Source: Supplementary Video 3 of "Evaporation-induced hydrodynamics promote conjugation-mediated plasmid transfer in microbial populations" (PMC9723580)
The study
The authors mix donor and recipient Escherichia coli in 2 µl droplets and keep them under non-evaporative (100% relative humidity), evaporative (on agar, 30% relative humidity) or Marangoni convection (agar with 1% polyethylene glycol, 30% relative humidity) conditions. They ask whether water flows at small scale affect where cells go and how often the conjugative plasmid RP4 is transferred.

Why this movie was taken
It shows the non-evaporative condition at single-cell scale. The cells are E. coli K12, the recipient strain, which carries the non-conjugative plasmid pNW33n encoding green fluorescent protein; the supplement names no donor cells in this movie. Single panel, shown in greyscale: bright objects are fluorescent cells on a grey background. Recorded at 100× magnification, with the emission wavelength given as 488 nm; initial concentration is given as 105 CFU/µl (probably 10^5). Scale bar 5 µm. The file has 300 frames; frame interval and playback speed are not stated, and no clock is printed.

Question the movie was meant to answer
How do individual cells behave, and how are they positioned relative to one another over time, in liquid without evaporation?

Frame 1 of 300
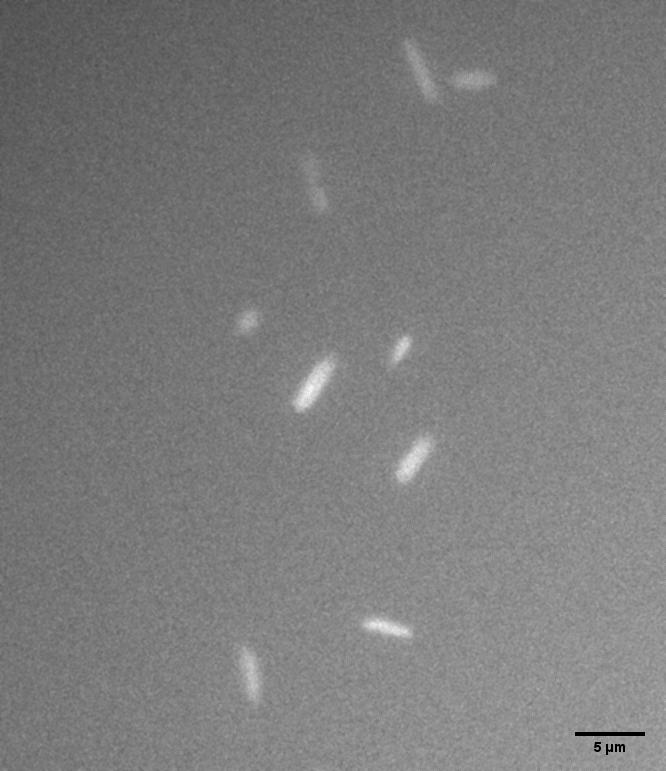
These are recipient *E. coli* K12 cells suspended in a droplet that is not drying. Each rod fills its cytoplasm with GFP made from pNW33n, a plasmid that cannot transfer itself, so the fluorescence reports where cells are and not conjugation. RP4 conjugation needs a donor to touch a recipient, joining their envelopes so that a single DNA strand can pass through. Encounter rate and contact time therefore matter. Without evaporation there should be little bulk flow, leaving Brownian motion, slow sedimentation and any flagellar swimming to bring cells together. At this scale, diffusion alone turns an *E. coli* cell only over about ten seconds or more in other work (PMC4438609), whereas a tumble does so in a fraction of a second (PMC3329434). The movie probes whether those processes alone gather cells or leave them dispersed.

At the start the population is sparse and unaggregated: nine or so separate cells, mostly 3–5 µm long, lie several micrometres apart and point in different directions. Three neighbours near the centre share a similar tilt, but one frame cannot separate chance from weak flow. Only the two uppermost rods come close, and their apparent near-contact could be overlap at different depths. Sharp, bright cells sit near the focal plane, while fainter ones are probably above or below it; the short, round one is probably a rod seen nearly end-on. One faint rod dims at its middle, perhaps a division site. Motility cannot yet be judged.

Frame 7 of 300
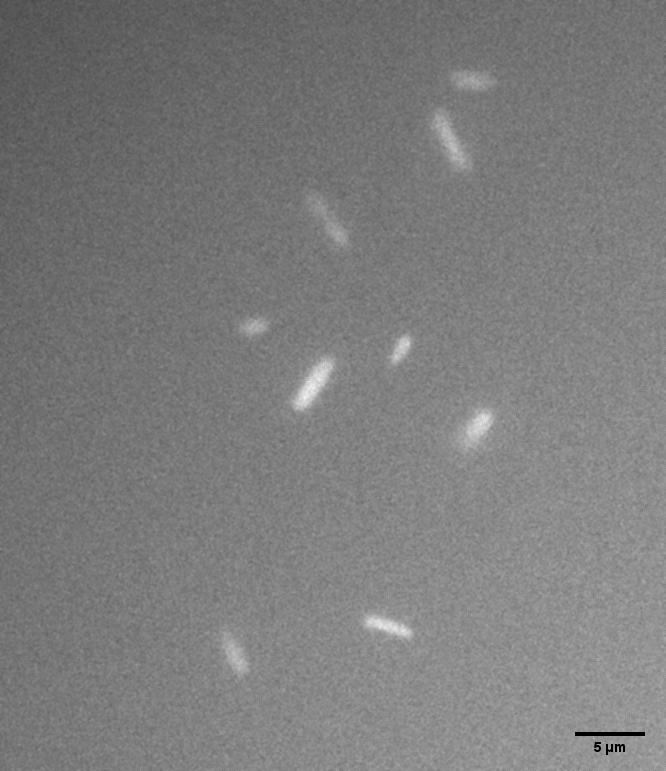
The recipients have split into two behaviours: four hold position and angle, while the rest move independently. The four fixed rods, including the large central one, are probably stuck to or resting on a surface, since free cells should jiggle and turn. The long upper rod travels about 5 µm in similar steps along its own axis, passing its horizontal neighbour and leaving it behind, so their closeness did not become lasting contact. The fainter rod below it travels about 3 µm the same way. The right-hand rod moves about 5 µm on a different heading, blurring as it tips out of focus and then reappearing; the lower-left rod reorients repeatedly.

These differing headings argue against one uniform current. Persistent axial travel suggests swimming, though local flow remains possible, and without a frame interval speed cannot decide it. Turning probably reflects Brownian rotation or tumbling. The round cell lengthens as it turns, supporting the end-on reading; the faint rod's mid-cell dimming has not persisted, weakening the division-site guess.

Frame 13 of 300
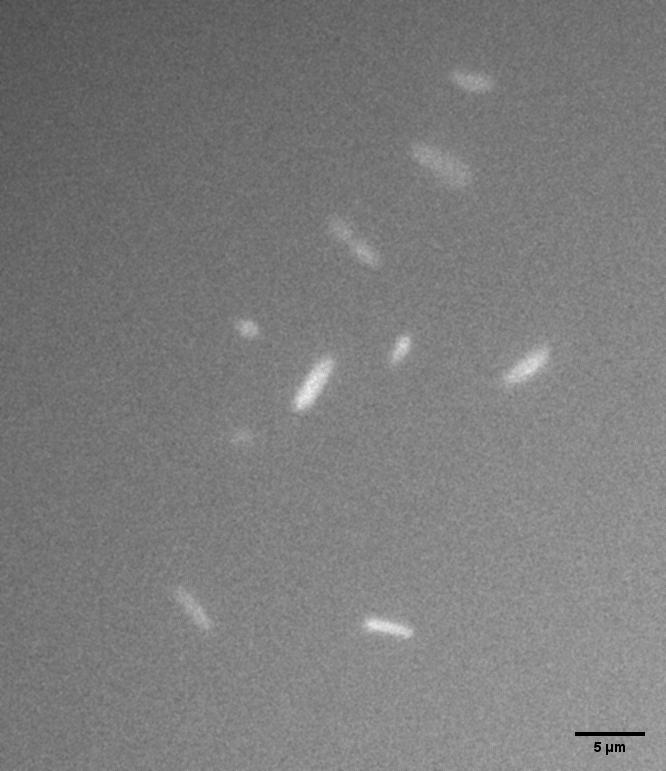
The free recipients keep going their separate ways, and none makes contact. The lower-left rod advances about 4 µm in even steps, roughly along its axis, while the faint upper rod covers about 2.5 µm in nearly the opposite direction. The right-hand rod travels nearly 6 µm on a third heading, turning steadily before swinging partly back. The long upper rod has slowed to about 2 µm, wobbling and then blurring as it leaves the focal plane. Its slowing weakens the case for sustained swimming; Brownian motion with weak local drift could also fit.

The four fixed rods hold place, and the short cell returns to a round profile with little displacement, perhaps pivoting on one attached pole. Near the central rod a faint new spot emerges, probably a cell entering focal depth, so exchange is three-dimensional.

The faint rod's mid-cell dimming has returned and persists over several frames, so I dismissed a division site too early; tilt remains possible.

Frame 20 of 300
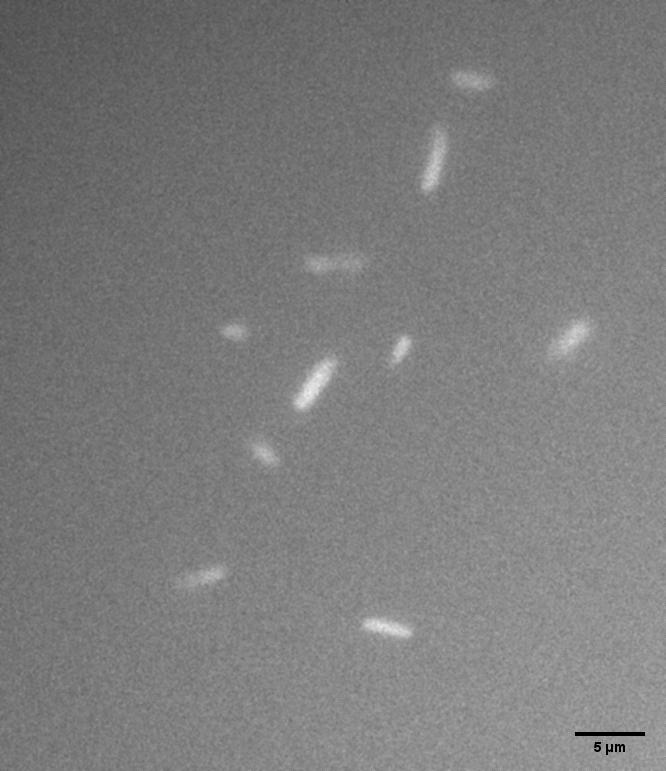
The free recipients now turn as much as they travel, which a tumble would explain as well as thermal rotation. The long upper rod swings by about 110°, mostly between frames 14 and 17, while its centre shifts less than 1 µm. The lower-left rod likewise turns through vertical to nearly horizontal, ending about 2.3 µm away after a path twice as long. Neither settles into a clear run along its new axis here. The right-hand rod advances nearly 4 µm and the two-lobed faint rod curves over about 3 µm, and both tend to keep the direction of their previous step. Pure diffusion would not do that, so weak swimming or local drift is likely for these two.

The faint spot near the central rod resolves into a short recipient, confirming that it entered the focal depth, yet it stays about 3 µm from its neighbour. No pair touches. The four fixed rods hold.

The faint rod's mid-cell dimming recurs as it rotates, strengthening the division-site reading; no separation is visible.

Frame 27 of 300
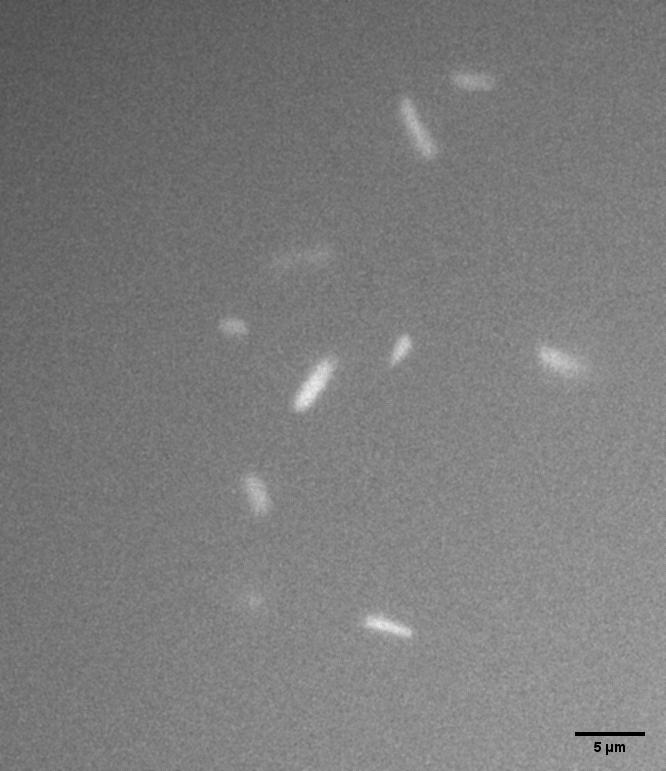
The free recipients still wander without a shared heading, and their turning now extends clearly into depth. The long upper rod foreshortens and blurs mid-turn, regains its full length by about frame 25, then covers most of its 2.7 µm along its new axis. Reorienting and then running that way is what a swimmer does after a tumble, so swimming regains weight for this cell, though local flow remains possible. The lower-left rod travels about 4 µm while swinging upright, then shrinks to a dim round spot as it turns nearly end-on and leaves focus.

The right-hand rod, which had looked most directed, follows a path of nearly 5 µm but ends only about 2 µm away, its axis swinging back and forth. The recent arrival below the central rod moves about 3 µm farther from it, so entering the same focal depth did not bring them together. No pair touches.

The four fixed rods hold, and the short round cell wobbles in place, consistent with tethering. The faint rod's mid-cell dimming shows early but becomes unreadable as it defocuses.

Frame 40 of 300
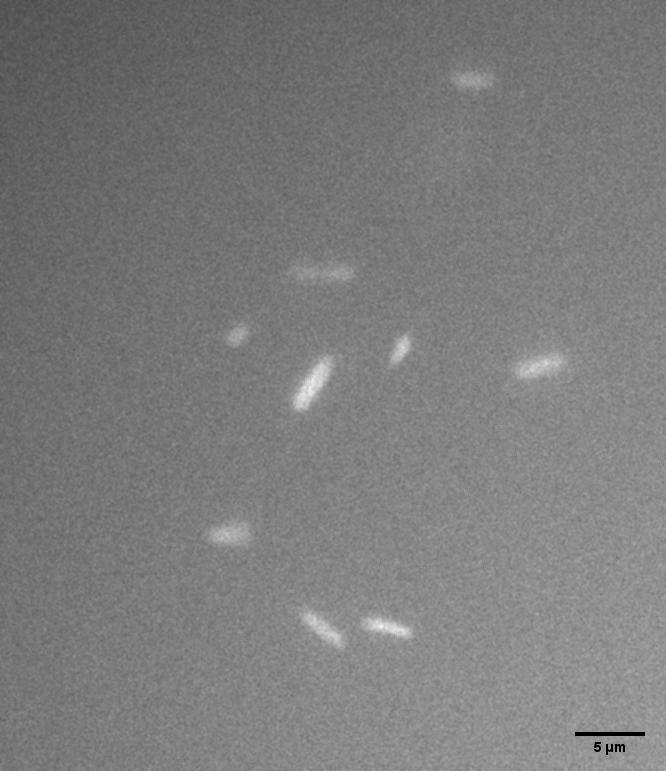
The lower-left recipient re-enters focus and travels toward a cell fixed in place, the nearest approach to an encounter so far. It lengthens from its end-on profile, then moves about 5 µm in fairly even steps, mostly along its axis, leaving roughly 1–2 µm between its tip and the stationary rod. Weak swimming regains some weight for this cell, though chance diffusion or local drift could also do this.

On the way it passes within about 1–2 µm of the recent arrival, which moves 3–4 µm on a diverging path. Their centres are about 9 µm apart by the end, so proximity again produced no lasting association.

The right-hand rod tips nearly end-on, then reappears with the opposite slant after a net move under 2 µm, as thermal rotation would predict. The long upper rod tilts, blurs and almost disappears, probably leaving the focal depth. The faint rod's mid-cell dimming is clear again on refocusing, supporting a division site.

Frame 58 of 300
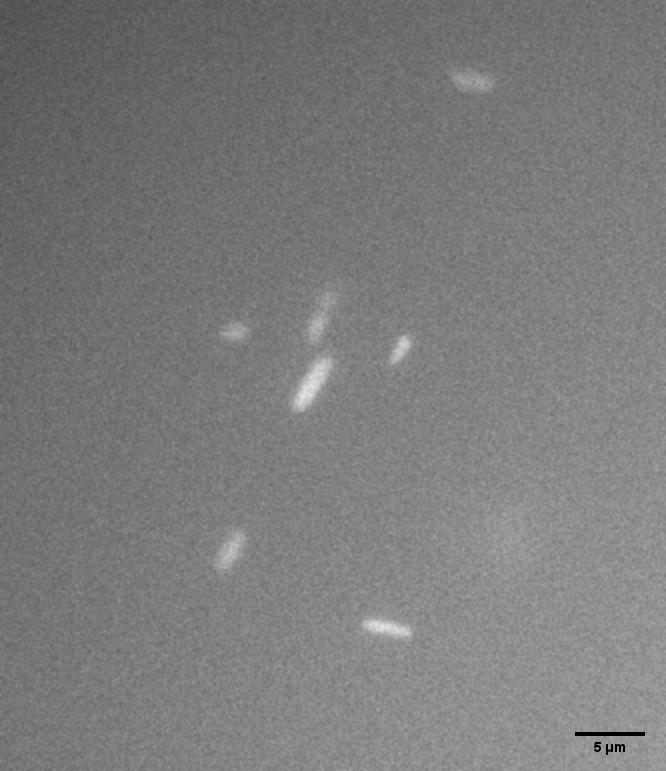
The approach to the fixed cell ends as a pass, not an attachment. The incoming recipient comes within about 1 µm of the stationary rod, curves around it and leaves the field by frame 52. It travels about 10 µm in mostly lengthening steps, nearly all along its axis as it turns, which makes this cell the best candidate for swimming. Local flow remains possible, because the recent arrival first moves the same way.

That arrival then stops while its neighbour speeds off, and drifts back to within about 1–2 µm of its start, turning through end-on to the opposite slant. Its steps keep a direction for several frames at a time, so this loop is more persistent than Brownian motion alone; weak swimming or a brief local flow fits better.

The faint rod swings upright and drifts about 3 µm toward the fixed central rod, leaving a gap near 1 µm in projection, with no clear contact. Its two lobes stay joined across the dim middle, still consistent with division. The right-hand rod blurs into a haze by frame 44; the haze drifts on through the field, so it is probably the same cell at another depth. The four fixed rods hold.

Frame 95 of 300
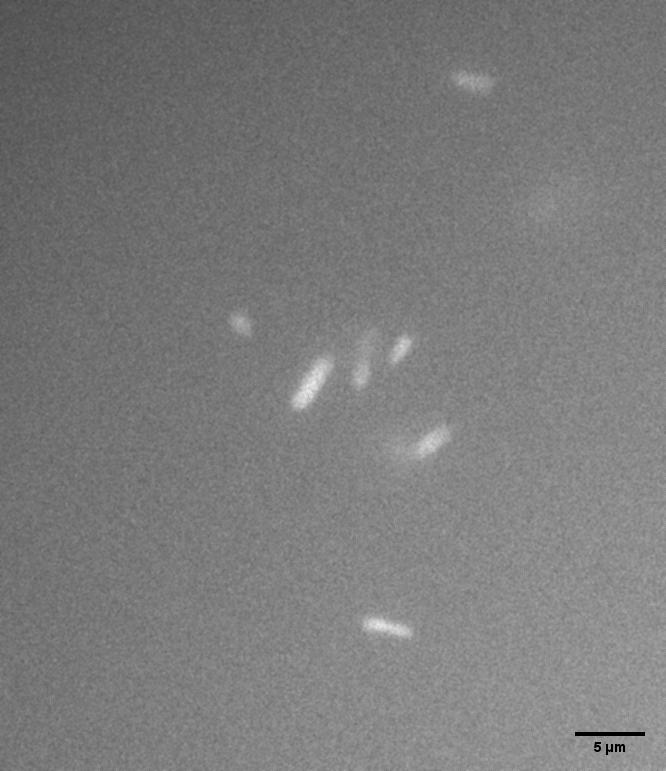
The free recipients now produce the first apparent cell-to-cell contact, but it does not hold. The faint rod's lower tip meets the fixed central rod's upper pole by about frame 62 and overlaps it through about frame 82. The faint rod then swings across the pole until its other lobe reaches the short fixed rod beyond, near frames 87–88, and by frame 95 it lies separately between these two fixed neighbours. Overlap at different depths remains possible, since it is less sharply focused. Its two lobes turn together, so no separation is visible. In other work, plasmids with short, rigid pili transfer less often in liquid than on solid surfaces (PMC5638413), and RP4 pili are of the short kind (PMC13434634).

The recent arrival travels about 19 µm along an arc by frame 83, at about 0.8 µm per frame and closely aligned with its axis, then nearly stops and turns. Swimming is the simplest reading, though local flow is not excluded. Because the faint rod barely shifts during most of that run, shared flow is less convincing, unless contact held it. An out-of-focus haze beside the arrival at the end may be another cell. The four fixed rods hold.

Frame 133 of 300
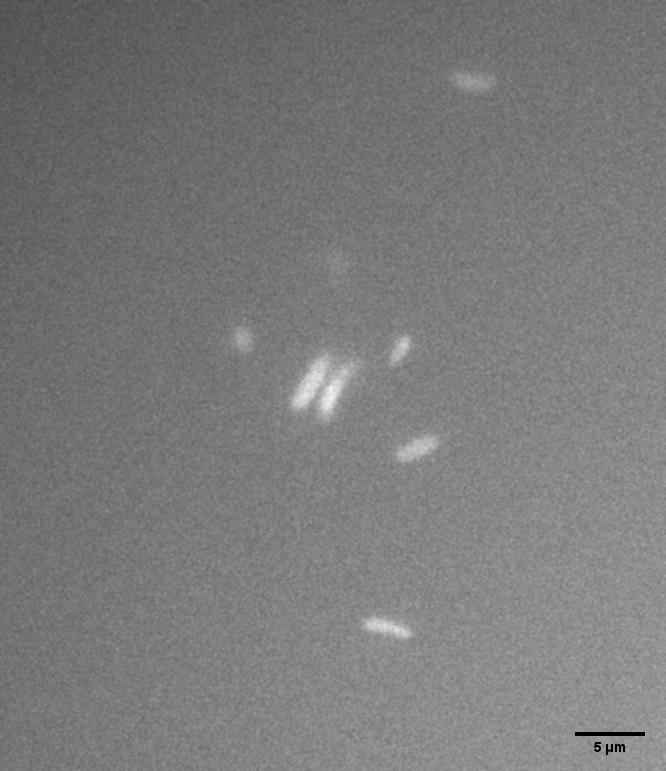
A newcomer now makes the closest pairing so far, coming to lie alongside the fixed central rod. The haze toward the upper right had probably been this cell below or above focus. It travels about 11 µm by frame 114, close to its own axis, and slows. It then swings round, meets the central rod's upper pole end to end by frame 121, tilts away and returns, and from about frame 127 slides down the rod's side. By frame 133 it lies nearly parallel, with only a thin dark gap. Swimming best explains the approach, though local flow remains possible; steric contact probably helped align the rods. Whether they adhere is not yet shown.

Another recipient visits the same rod first. It emerges from the haze beside the recent arrival, lies almost end to end with it around frames 97–101, then crosses to the central rod. It lies parallel to that rod at frames 112–113, brings a pole to its lower end at frame 114, and blurs away past it by about frame 120. The two-lobed faint rod comes close to the short fixed rod again, then defocuses from about frame 106, so division stays unresolved.

The recent arrival now swings repeatedly with its centre shifting under 2 µm, suggesting surface tethering after its long run, or thermal rotation. The four fixed rods hold.

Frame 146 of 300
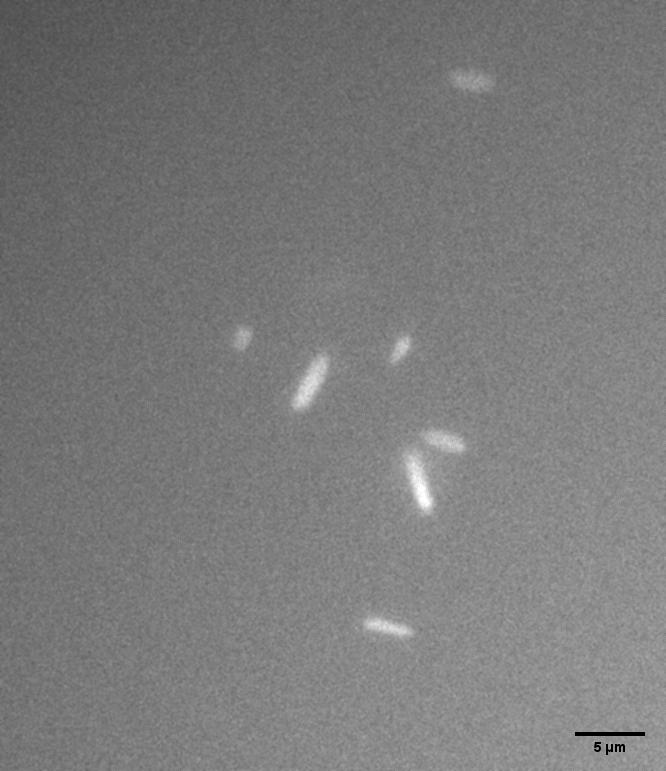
The close pairing with the central rod does not hold, so lying side by side was not adhesion. By frame 135 the newcomer has swung about 90°, leaving only one pole near the fixed rod, and it then moves off, ending about 7 µm away after uneven steps. Swimming with a tumble would fit the change of heading, though deflection by the fixed rod or local flow could contribute; its blur around frames 136–141 shows it tipping in depth.

It then passes the recent arrival, reaching near-contact at frame 139. As it moves through, the arrival's near pole sweeps about 5 µm out of its path, while the opposite pole shifts only about 1 µm. That pivot strengthens the tethering reading, and the newcomer probably pushed the free end aside directly or through the fluid between them. By frame 146 they form a V with a narrow gap, so again no stable pair is evident.

Beyond the central rod's upper pole, a compact faint recipient comes into focus, probably standing nearly end-on, and blurs again by frame 146. It may be the two-lobed rod at another angle, because a haze led from that cell to this spot.

The four fixed rods hold.

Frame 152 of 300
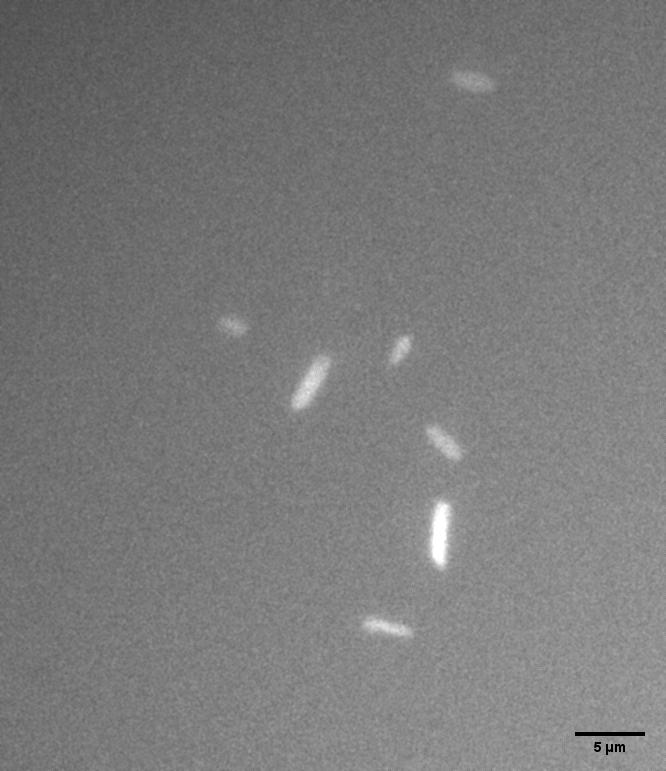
The V-shaped pair comes apart, so the newcomer's near-contact with the recent arrival was brief too. The newcomer moves about 4 µm away, close to its own axis, and turns by roughly 20°. It is slow at first, about 0.5 µm per frame or less, then takes larger, even steps of about 0.85 µm over the last three frames, opening a gap of about 3 µm. Swimming would explain this steady axial travel, and the speeding up could reflect release from drag near its neighbour. Local flow would have to be very confined, since the arrival's centre barely moves. The newcomer also brightens and sharpens as it settles into focus.

The arrival rotates about 25–30° with both poles shifting, so a tether at one pole looks less likely than I proposed; mid-body attachment or thermal rotation fits better. By contrast, the short cell left of the central rod sweeps about 80° around one nearly stationary pole, supporting polar tethering. The four fixed rods hold.

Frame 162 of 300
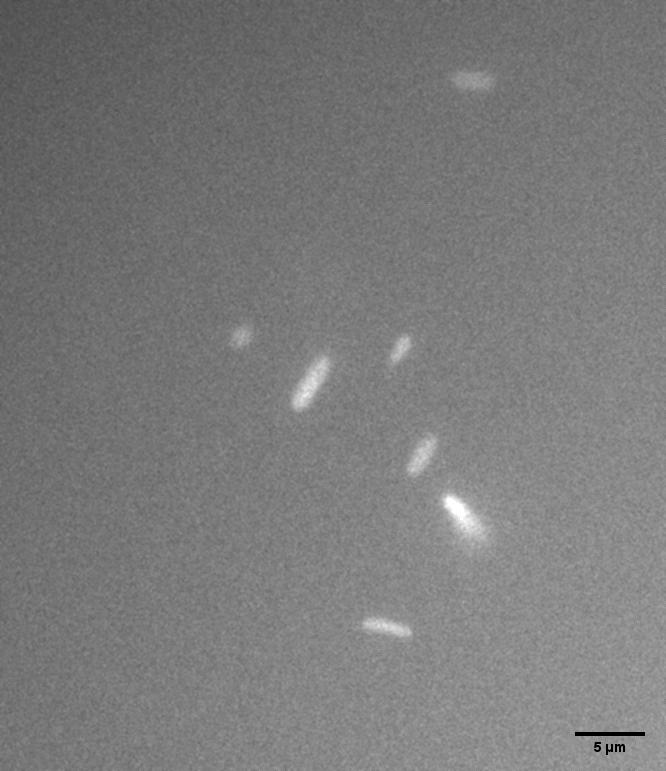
The newcomer's run stops in the liquid and gives way to turning, so directed travel again ends without an encounter. From frame 152 to 160 its centre stays within about 0.6 µm while its axis rocks by tens of degrees. Its lower end then blurs as it tips in depth, and by frame 162 the rod has swung to the opposite slant, its upper pole moving little and its lower pole about 4 µm. A long tumble, a snag on a surface, or thermal rotation after swimming ceased could each explain this. The abrupt halt argues against steady flow carrying it.

The recent arrival rotates about 80° in one direction around an upper pole that shifts less than 1 µm, so I discounted polar tethering too soon; whether flagella or thermal motion drives the sweep is unclear. It stays roughly 2 µm from the newcomer, without contact.

The short cell beside the central rod turns through end-on with about 1 µm of displacement. The four fixed rods hold.

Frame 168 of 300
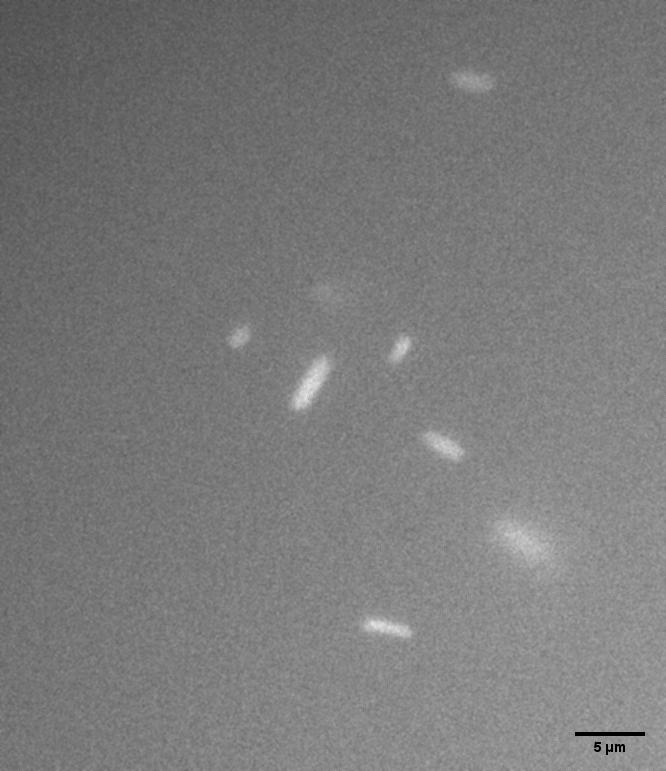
The newcomer resumes travelling, so its halt was a pause, which favours a long tumble or brief snag over lost motility. Through frame 165 it mostly turns in depth, its soft end switching from lower to upper pole before the whole rod blurs. It then covers about 3 µm in three frames, roughly along its axis and away from its neighbour, before partly refocusing. Swimming is the simplest reading, though projection and blur make the path uncertain.

The recent arrival sweeps about 90° back the way it came: its upper pole shifts about 0.6 µm, its lower pole nearly 4 µm. This undoes the swing it made up to frame 162, so polar tethering still fits, but steady rotation in one sense does not. Thermal swinging about the tether, a flagellar motor that switched direction, or the newcomer's wake could each reverse it.

The haze above the central rod brightens, probably the same recipient nearing focus again. The short cell wobbles, the four fixed rods hold, and no pair touches.

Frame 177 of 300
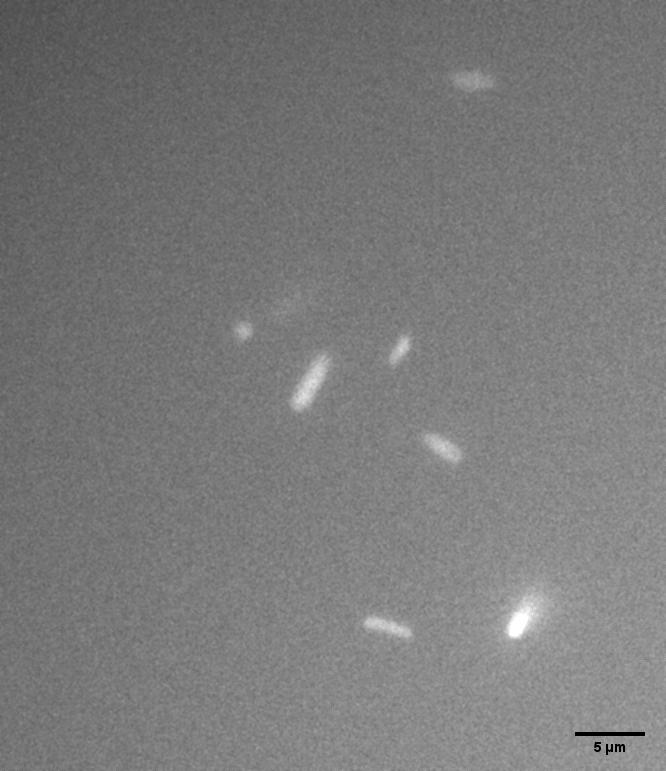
The one clearly mobile recipient, the newcomer, reorients smoothly and then sets off along its new axis, the sequence expected of a swimmer. It turns about 90° in one direction while drifting partly sideways, and covers about 4 µm over the last four frames, first obliquely and then nearly along its axis. In other work, *E. coli* swimming close to a surface curve this way (PMC4438609), but a slow tumble or local flow could also turn it. Its lower pole becomes very bright while the upper pole stays soft, so the rod is probably tilted through the focal depth; new GFP would not mature this fast. It ends about 7 µm from its nearest neighbour.

The recent arrival keeps the slant it returned to and wobbles by only about 10°, so its wide sweeps have stopped, which further weakens the case for continuous motor-driven rotation. The four fixed rods hold.

The short cell turns nearly end-on almost in place, still consistent with tethering. The haze beside it stretches into a faint rod shape and shifts about 2.5 µm toward it, probably a recipient at another depth. No contact forms.

